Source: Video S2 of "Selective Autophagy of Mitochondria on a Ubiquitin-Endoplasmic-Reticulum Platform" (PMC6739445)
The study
The authors treat cultured mammalian cells with ivermectin, a drug they use to induce mitophagy (removal of mitochondria by autophagy), and combine live imaging, electron microscopy and gene knockouts to study how the autophagy machinery and mitochondria interact.

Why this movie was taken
It follows autophagy markers and mitochondria together in living HEK293 cells treated with ivermectin. Panels from top to bottom: DFCP1 (green; GFP-DFCP1, reporter of omegasomes, PI3P-rich regions of the ER), LC3 (red; CFP-LC3, autophagosome membrane protein), MITO (blue; mCherry-MITO, mitochondria), and the merge. Colours are display colours, not those of the fluorescent proteins. Wide-field, 100x objective; the text gives one frame every 10 s for this group of videos. The printed clock, apparently min:s, reads 00:00 in the first frame and 14:50 in the last. The video has parts A and B; the changed panel size suggests they are joined in this file, so the clock may restart. No scale bar is visible in the two frames seen.

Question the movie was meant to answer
How do the DFCP1 and LC3 signals behave over time relative to individual mitochondrial fragments, and to each other?

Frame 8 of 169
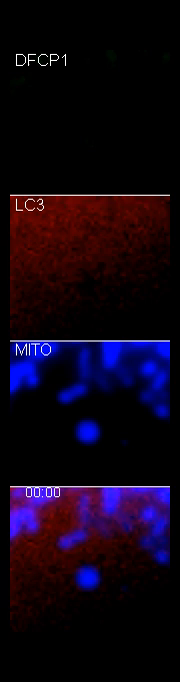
These HEK293 cells are being pushed by ivermectin to digest their own mitochondria. In autophagy generally, the ULK1/FIP200 complex gathers at a site on or near the ER and activates the lipid kinase VPS34, which makes PI3P. DFCP1 binds that PI3P, so a DFCP1 spot or ring marks an omegasome, the platform where the autophagosome membrane grows. LC3, soluble until it is attached to lipid, then concentrates on that membrane as it closes around the cargo. The movie asks in what order, and where, these two steps occur on a single mitochondrial fragment, and whether engulfment happens in one sweep or in stages.

At clock zero, neither step is visible here. DFCP1 forms no clear spot, and LC3 is spread through the cytosol without puncta, thinning away on one side, probably where the cell flattens toward its edge. The mitochondria are mostly short rods and spheres. One round fragment lies apart from the crowded population, which makes it an easy candidate to follow. This shape fits drug-induced fragmentation, although no untreated cell is shown for comparison and the clock need not start at drug addition. The fragment still carries strong mCherry-MITO signal with no autophagy marker around it, so it looks like cargo not yet visibly targeted.

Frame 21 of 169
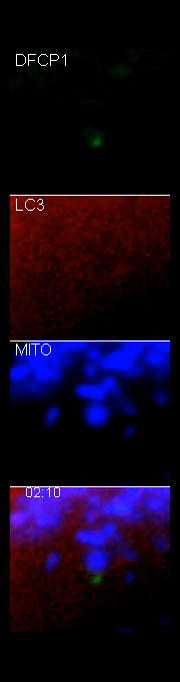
The cell has begun building an omegasome against the isolated round mitochondrion, so this fragment now looks targeted. A DFCP1 spot emerges by about 00:40 at the fragment's margin facing away from the other mitochondria. It stays faint, dims around 01:50, then is clearly brighter at 02:10. Local PI3P is probably accumulating as VPS34 works on ER membrane beside the cargo, though a brightness change could partly reflect movement in focus.

The spot keeps to the same side as the fragment shifts toward its neighbours after 01:10, which suggests the ER platform is physically tethered to the mitochondrion rather than passing by. DFCP1 marks only one patch, not a ring around the fragment.

LC3 forms no obvious punctum in single frames. Taken together, though, the frames from 00:40 to 02:10 carry a weak LC3 excess exactly at the DFCP1 spot and not elsewhere around the fragment, nor clearly there before 00:40. A little LC3 may therefore arrive almost with DFCP1, or some GFP signal may leak into the CFP channel, so the order of arrival is not settled here. The fragment keeps its shape and its mCherry-MITO signal, as expected if degradation has not begun. Nearby rods keep rearranging without comparable DFCP1 spots.

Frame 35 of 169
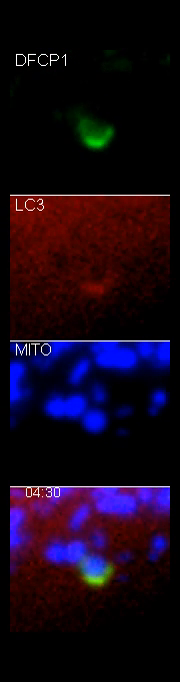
The omegasome has grown from a spot into a cup along the mitochondrion, and LC3 is now plainly concentrating within it, so an autophagosome membrane is probably starting to form there. DFCP1 strengthens steeply from 02:20, spreads along the fragment's margin from about 03:00 and by 04:30 is a bright crescent on the outward side, with fainter signal reaching back over the fragment. Its curve follows the cargo, suggesting that the mitochondrial surface guides the platform's growth.

LC3 becomes a visible patch at the DFCP1 spot by about 02:40, weakens around 03:30–03:40, then forms a short band within the DFCP1 crescent from 03:50. A clear patch thus comes about two minutes after DFCP1 first appeared, and a band about three. In autophagy generally, PI3P recruits WIPI2, which binds ATG16L1 and so directs LC3 lipidation (PMC4104028); some GFP bleed-through into the CFP channel cannot be excluded.

The DFCP1 patch swings beside the fragment at 02:30 before returning outward, so it stays attached while its angle changes. The fragment keeps its size and mCherry-MITO signal: engulfment is still partial.

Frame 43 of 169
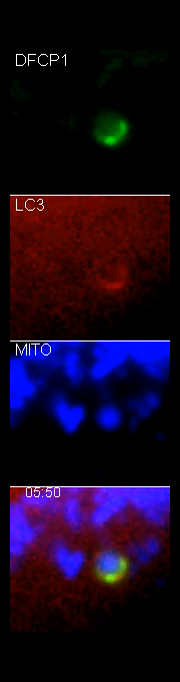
The omegasome and its LC3-positive membrane are lengthening together around one side of the mitochondrion. DFCP1 goes from an outward cup at 04:30 to a stronger crescent over the outward base and one flank at 05:50, covering somewhat under half of the circumference, with a weak haze over the rest of the fragment. LC3 lengthens from a short band into a thin arc along the same bright sector, and the two cover similar spans. The haze could be omegasome above or below the focal plane. Matching LC3 there would be too weak to see, so this interval does not show the PI3P platform running ahead of LC3; bleed-through would also favour the brightest DFCP1 regions.

Both markers weaken around 05:00 and again at 05:20–05:40, when the fragment's own mCherry-MITO signal dims too, then all recover by 05:50. The structure therefore probably tilted or left focus rather than disassembled.

The fragment also drew away from the paired mitochondrion it had been touching, leaving a clear gap by 05:20, and the omegasome moved with it. That supports tethering and frees the cargo's inner side for wrapping. It remains round and mCherry-MITO-positive, with no sign of degradation.

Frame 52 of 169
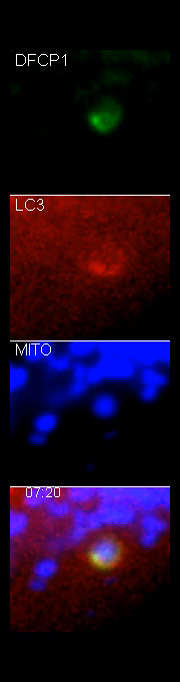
The omegasome is being remodelled over the mitochondrion while the LC3-positive membrane spreads to cover more of it. DFCP1 shifts from a crescent along the base and one flank at 06:20 to a branched pattern across the fragment's face at 06:30–06:50. By 07:20 it is a dimmer, uneven ring with one bright patch on the opposite side of the base. The PI3P-rich ER is probably a curved, patchy cradle that rolls with the cargo or redistributes around it; a change of tilt or focus could explain much of this, so the dimming is not yet omegasome disassembly.

LC3 brightens as a short band at 06:20, then broadens by 07:20 into a weak, beaded cup reaching beyond the brightest DFCP1 patch. That mismatch makes bleed-through a less complete explanation and fits continued LC3 recruitment.

The fragment keeps its mCherry-MITO signal, so degradation is not evident. The neighbouring mitochondrion elongates, then resolves into two rounded bodies, by division or untangling of overlapping fragments, yet gains no comparable DFCP1 structure: targeting remains selective here.

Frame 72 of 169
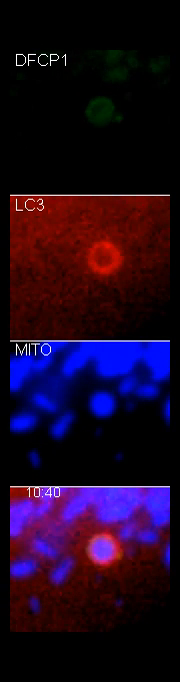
The autophagosome membrane now appears to surround the mitochondrion, and the omegasome that built it first peaks and then disassembles. LC3 opens as a C at 07:30–07:50 and is a continuous ring by about 08:10, growing brighter and smoother by 09:00. DFCP1 does not fade as the ring closes. It is weak at 07:40, then gathers into a bright ring of its own with two strong knots on roughly opposite sides at 08:10–08:40. The knots step around the rim between frames, probably because cargo and platform roll together, although DFCP1 could be redistributing along the ER. Total DFCP1 is highest near 08:50, about one and a half times its 07:40 level.

From 09:10 DFCP1 draws into a spotted cap on the outward side while LC3 stays a full ring. It is a thin, dim ring with a short tail at 10:10, and by 10:40 only a faint ring and a small separate spot remain, about a quarter of the peak signal. Because LC3 and mitochondria stay sharp, loss of focus is unlikely. PI3P is probably being removed or VPS34 leaving, and the tail may be ER platform peeling away.

LC3 persisting as DFCP1 fades rules out bleed-through as the main source of its ring; the residual DFCP1 ring could itself include some CFP signal. The LC3 ring travels with the fragment during its outward excursion, so membrane and cargo are coupled. Strong mCherry-MITO signal indicates engulfment without evident degradation; wide-field imaging cannot show whether the membrane has sealed.

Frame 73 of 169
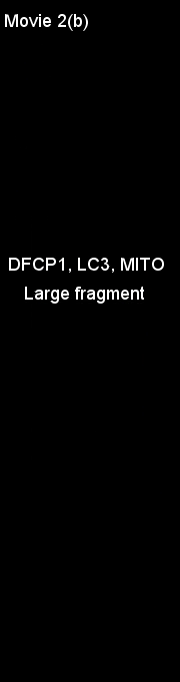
The record of the first mitochondrion ends here, with a title card introducing part (b), "Large fragment", so no biological change occurs in this frame. The first fragment was last seen at 10:40 inside a complete LC3 ring, with DFCP1 reduced to a faint ring and a small spot just outside the LC3 membrane. That is about ten minutes after DFCP1 first appeared, and the mCherry-MITO signal was still strong. Part (a) therefore shows the autophagosome being built, but not lysosome fusion or loss of the cargo.

The next fragment probably comes from a separate recording, so its clock should not be read as a continuation. Larger cargo tests how the machinery scales, because more membrane must be made to cover more surface. The cell might enlarge one omegasome, start several along the mitochondrion, or extend the DFCP1 phase. If one platform sweeps across the surface, DFCP1 and LC3 should advance from a single site; several sites would give separate patches that later join.

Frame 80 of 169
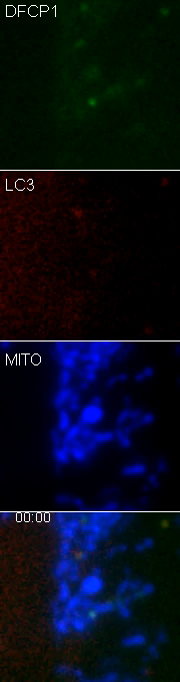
Part (b) opens on a cell where autophagy is already active in places, but its largest mitochondrion is not yet visibly being wrapped. This rounded body is nearly twice as wide as the surrounding rods and carries very strong mCherry-MITO signal. It is probably a swollen or collapsed mitochondrion, although several packed together would look similar. A small lobe at one side could be a bud or a touching neighbour. No scale is given, so its size cannot be compared directly with the fragment in part (a); the title card is what calls it large.

DFCP1 shows only a faint haze over this body, which could be early PI3P-rich ER or bleed-through. The brightest DFCP1 spot lies a short distance away, among neighbouring rods, so it cannot yet be assigned to the large fragment. LC3 forms no arc or ring there. A few weak LC3 puncta elsewhere coincide with DFCP1 spots, probably other forming autophagosomes.

Diffuse LC3 is strongest where mitochondria are absent and DFCP1 is low, probably the nucleus, where soluble tagged LC3 is known to be enriched (PMC2843706).

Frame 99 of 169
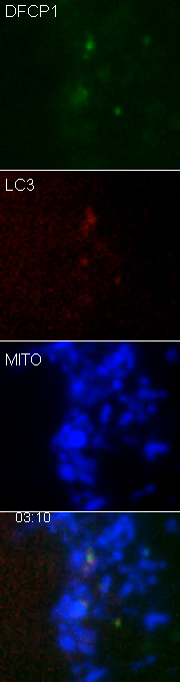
The cell now appears to start an omegasome on the large mitochondrion, which has moved into the cluster of neighbours by 00:30 and is recognisable as its brightest, roundest body. The earlier DFCP1 spot nearby fades by 01:00. A new one appears at the body's margin by 01:20–01:30, brightens at 02:10, then broadens into a patch over its face by 02:40 and has lost about a third of its strength by 03:10. PI3P is probably spreading from this single site and then partly subsiding, although tilt could contribute.

A weak LC3 punctum lies at the same place from 01:30 and is far from an arc. It resembles part (a), where a trace of LC3 lay at the DFCP1 spot from early on. It could be prompt lipidation, LC3 on pre-existing membrane, or bleed-through.

A second, stronger site among nearby mitochondria carries DFCP1 and clustered LC3 from about 01:00; its DFCP1 dims somewhat by 03:10 while LC3 persists. A third, small double-positive spot sits in a mitochondria-free gap, so not all autophagy here visibly involves mitochondria.

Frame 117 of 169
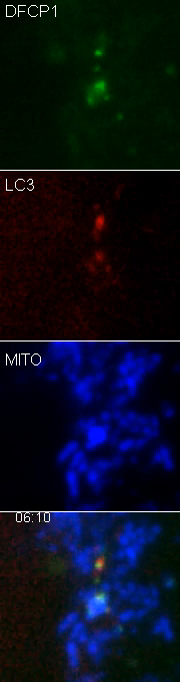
The cell is now building a multi-part omegasome over the large mitochondrion in successive pulses, and LC3-positive membrane is forming with it. DFCP1 is at a low ebb around 03:20, then becomes a curved band along the margin facing the second site by 04:10, plus a patch over the body's face, and roughly doubles by 04:30. It breaks into several weaker spots by 05:10, falls to a haze by 05:30–05:40, and is bright but clumpy again by 06:10. LC3 forms a matching arc at 04:10, then a weaker, beaded pattern, still short of a ring. Several platforms may be working on this cargo in turn, or one uneven platform may be seen from changing angles. In other ivermectin-treated cells, the upstream factor ATG13 also arrives on a mitochondrion in repeated pulses (PMC8143212). Close overlap leaves some bleed-through possible.

At the second site, DFCP1 peaks near 04:20, lingers, and shrinks to a small spot by 06:10 while LC3 stays strong. Its timing differs from the large body's, which suggests local control. The two draw closer through the interval, and from 05:50 a thin chain of DFCP1 spots with some LC3 runs between them, as if they share a strand of ER.

The large body keeps its strong mCherry-MITO signal, with no evident degradation.

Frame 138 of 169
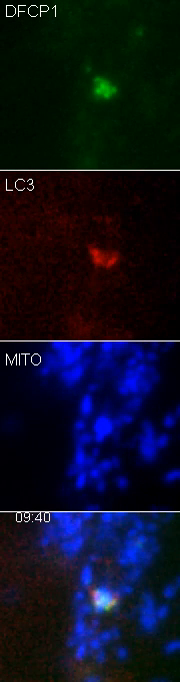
The cell is still enlarging the omegasome on the large mitochondrion, and the LC3-positive membrane is lengthening without stably enclosing it. DFCP1 keeps its strength as several spots over the face and margins through 07:00, then nearly doubles into two connected lobes along the margins by 08:20–08:30, and is a compact cluster of spots by 09:40. LC3 rises with it, from weak beads at 06:10 to a nearly closed loop at 08:30–08:50, but opens to a C at 09:10 and a cup at 09:40. That loop probably reflected viewing angle or the LC3 body described next.

The second site loses most of its DFCP1 by 07:00 while keeping LC3, the hand-off seen in part (a). It moves down the strand linking it to the large body, meets the body's margin by about 07:40, and caps the open end of the LC3 loop at 08:30–08:50. It swings outward at 09:00 and is no longer separate by 09:10; it may have joined the growing membrane, come to overlie it, or left focus.

About eight minutes after DFCP1 appeared, part (a) had a continuous LC3 ring; here DFCP1 remains strong and coverage partial. A larger cargo may prolong PI3P-driven growth, but one example cannot show it. The body retains its mCherry-MITO signal, and its small lobe travels with it, probably part of the same mitochondrion.

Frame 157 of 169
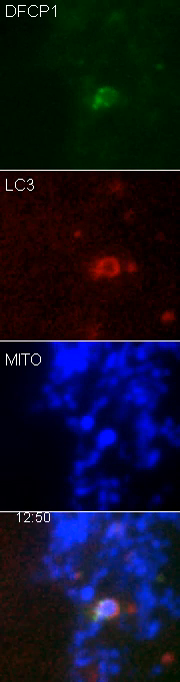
The cell appears to go through another round of omegasome growth around the large mitochondrion and then surrounds it more fully with LC3-positive membrane. DFCP1 spreads from a cluster into a patchy ring at 10:10, then shrinks toward one side and roughly halves by 11:10. It returns as a bright ring by 11:50, peaks near 12:00 at more than twice that low, and has halved again by 12:50. The surrounding mitochondria are equally sharp at the low and the peak, so gross defocus does not explain the cycle, though tilt could contribute. PI3P production probably comes in rounds here, with this round following the last by about three minutes, after gaps nearer two earlier on. For ATG13 in ivermectin mitophagy, lengthening gaps between pulses have been read as the machinery taking longer to find bare mitochondrial surface (PMC8143212).

LC3 is loop-like at 10:10–11:10, climbs again as DFCP1 peaks, and is a clear, nearly continuous ring by 12:40–12:50 as DFCP1 weakens. This resembles part (a)'s hand-off, but later.

An LC3 strand runs off the ring's flank from about 11:20 to 12:30, and a second one, accompanied by DFCP1, extends toward the main mitochondrial population. They could be contributing membrane or be separate autophagic structures. A body at the same flank is distinct at 10:30–10:40 and again by 12:50; it cannot be traced to the earlier second site. Strong mCherry-MITO signal still argues against degradation.

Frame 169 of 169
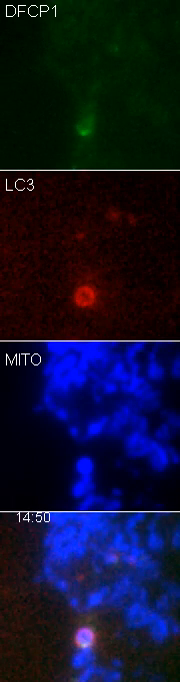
The autophagosome membrane now appears to surround the large mitochondrion, and its omegasome is withdrawing. LC3 holds as a continuous ring from about 13:00 and becomes smoother and rounder by 14:30. DFCP1 is by contrast a weak, patchy ring with a side cluster until 13:40. It then contracts to a patch with a tail trailing toward the main mitochondrial population, and by 14:50 to a small marginal cup beside the neighbouring rods, with the tail still faint. The LC3 ring no longer matches the DFCP1 pattern, so bleed-through cannot explain it. As in part (a), PI3P-rich ER is probably peeling away from one side. DFCP1 is still present more than 13 minutes after it appeared, well beyond the roughly five and a half minutes reported for omegasomes in starved cells of another line (PMC10329651). Bulky cargo may need longer building.

From 13:40 the body moves away from the main population with both markers attached, ending against a small group of other mitochondria, and its pear shape rounds up. The membrane may be tightening around it, or its lobe may have detached or turned out of view. The flanking LC3 body leaves the ring by 13:20, so at that stage it was a neighbour rather than part of the closed membrane. Strong mCherry-MITO signal shows no evident degradation; sealing and lysosome fusion remain untested.

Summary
Under ivermectin, these HEK293 cells build autophagosomes on individual mitochondria. PI3P-rich ER, reported by DFCP1, forms a platform at the cargo, and LC3-bearing membrane grows along it. In part (a), DFCP1 appears beside a round mitochondrion at about 00:40, with at most a trace of LC3. LC3 is a visible patch by 02:40 and a band from 03:50. At 05:50 both cover similar arcs, under half of the rim. LC3 forms a continuous ring by about 08:10, while DFCP1 is still rising to its peak near 08:50; DFCP1 then withdraws to one side and is a faint remnant by 10:40. In part (b), on a separate clock, DFCP1 and weak LC3 mark a mitochondrion labelled large by 01:30. DFCP1 becomes multi-part and rises and falls, with clear peaks near 02:30, 04:30, 08:50 and 12:00. LC3 stays incomplete until a continuous ring holds from about 13:00 as DFCP1 withdraws to one side. Both mitochondria keep strong mCherry-MITO signal, so the movie shows apparent engulfment without evident degradation. Membrane sealing and lysosome fusion are not tested.

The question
The movie answers this partly. In both fragments DFCP1 and LC3 share one starting site on the mitochondrial surface, DFCP1 dominates early, LC3 extends along it to a ring, and DFCP1 leaves while the LC3 ring persists (frames 21–72; 99–169). Whether DFCP1 truly arrives before LC3 is unresolved, because faint LC3 is already at the DFCP1 spot in both parts and GFP bleed-through could mimic it. The large fragment takes longer to be ringed (over 11 minutes from first DFCP1, against about seven and a half) and shows repeated DFCP1 rounds. Two fragments cannot establish that size sets the difference, and without a scale bar their sizes cannot be compared directly. Crowded neighbours, wide-field blur and tilt limit the count of separate platforms.

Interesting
First, DFCP1 on the large mitochondrion comes in rounds: it halves by 11:00 and more than doubles by 12:00 while the surrounding mitochondria stay equally sharp. In ivermectin mitophagy, ATG13 also arrives in repeated pulses with lengthening gaps, and more pulses on wider mitochondria (PMC8143212), so PI3P may be made patch by patch until the cargo is covered. I am fairly sure of the signal change, but tilt is not excluded. Fast volumetric imaging, with a VPS34 inhibitor added between rounds, would test this.

Second, departing DFCP1 collects on one side and forms a tail in both parts (09:10–10:10; after 13:40), as if ER peels away from one attachment rather than dissolving evenly. DFCP1's ATPase activity helps large omegasomes constrict and release autophagosomes (PMC10329651), so an ATPase mutant could be compared. I am fairly sure of the asymmetry, not of its cause. An ER membrane marker with super-resolution or correlative electron microscopy could show the connection.

Third, as the small fragment's LC3 ring closes, two bright DFCP1 knots step around its rim (08:10–08:40). The cargo may roll inside the ER cradle, or the knots may mark the moving edge of the omegasome; confidence is moderate for the motion and low for its cause. Imaging every second with an off-centre mark on the mitochondrion would separate these.

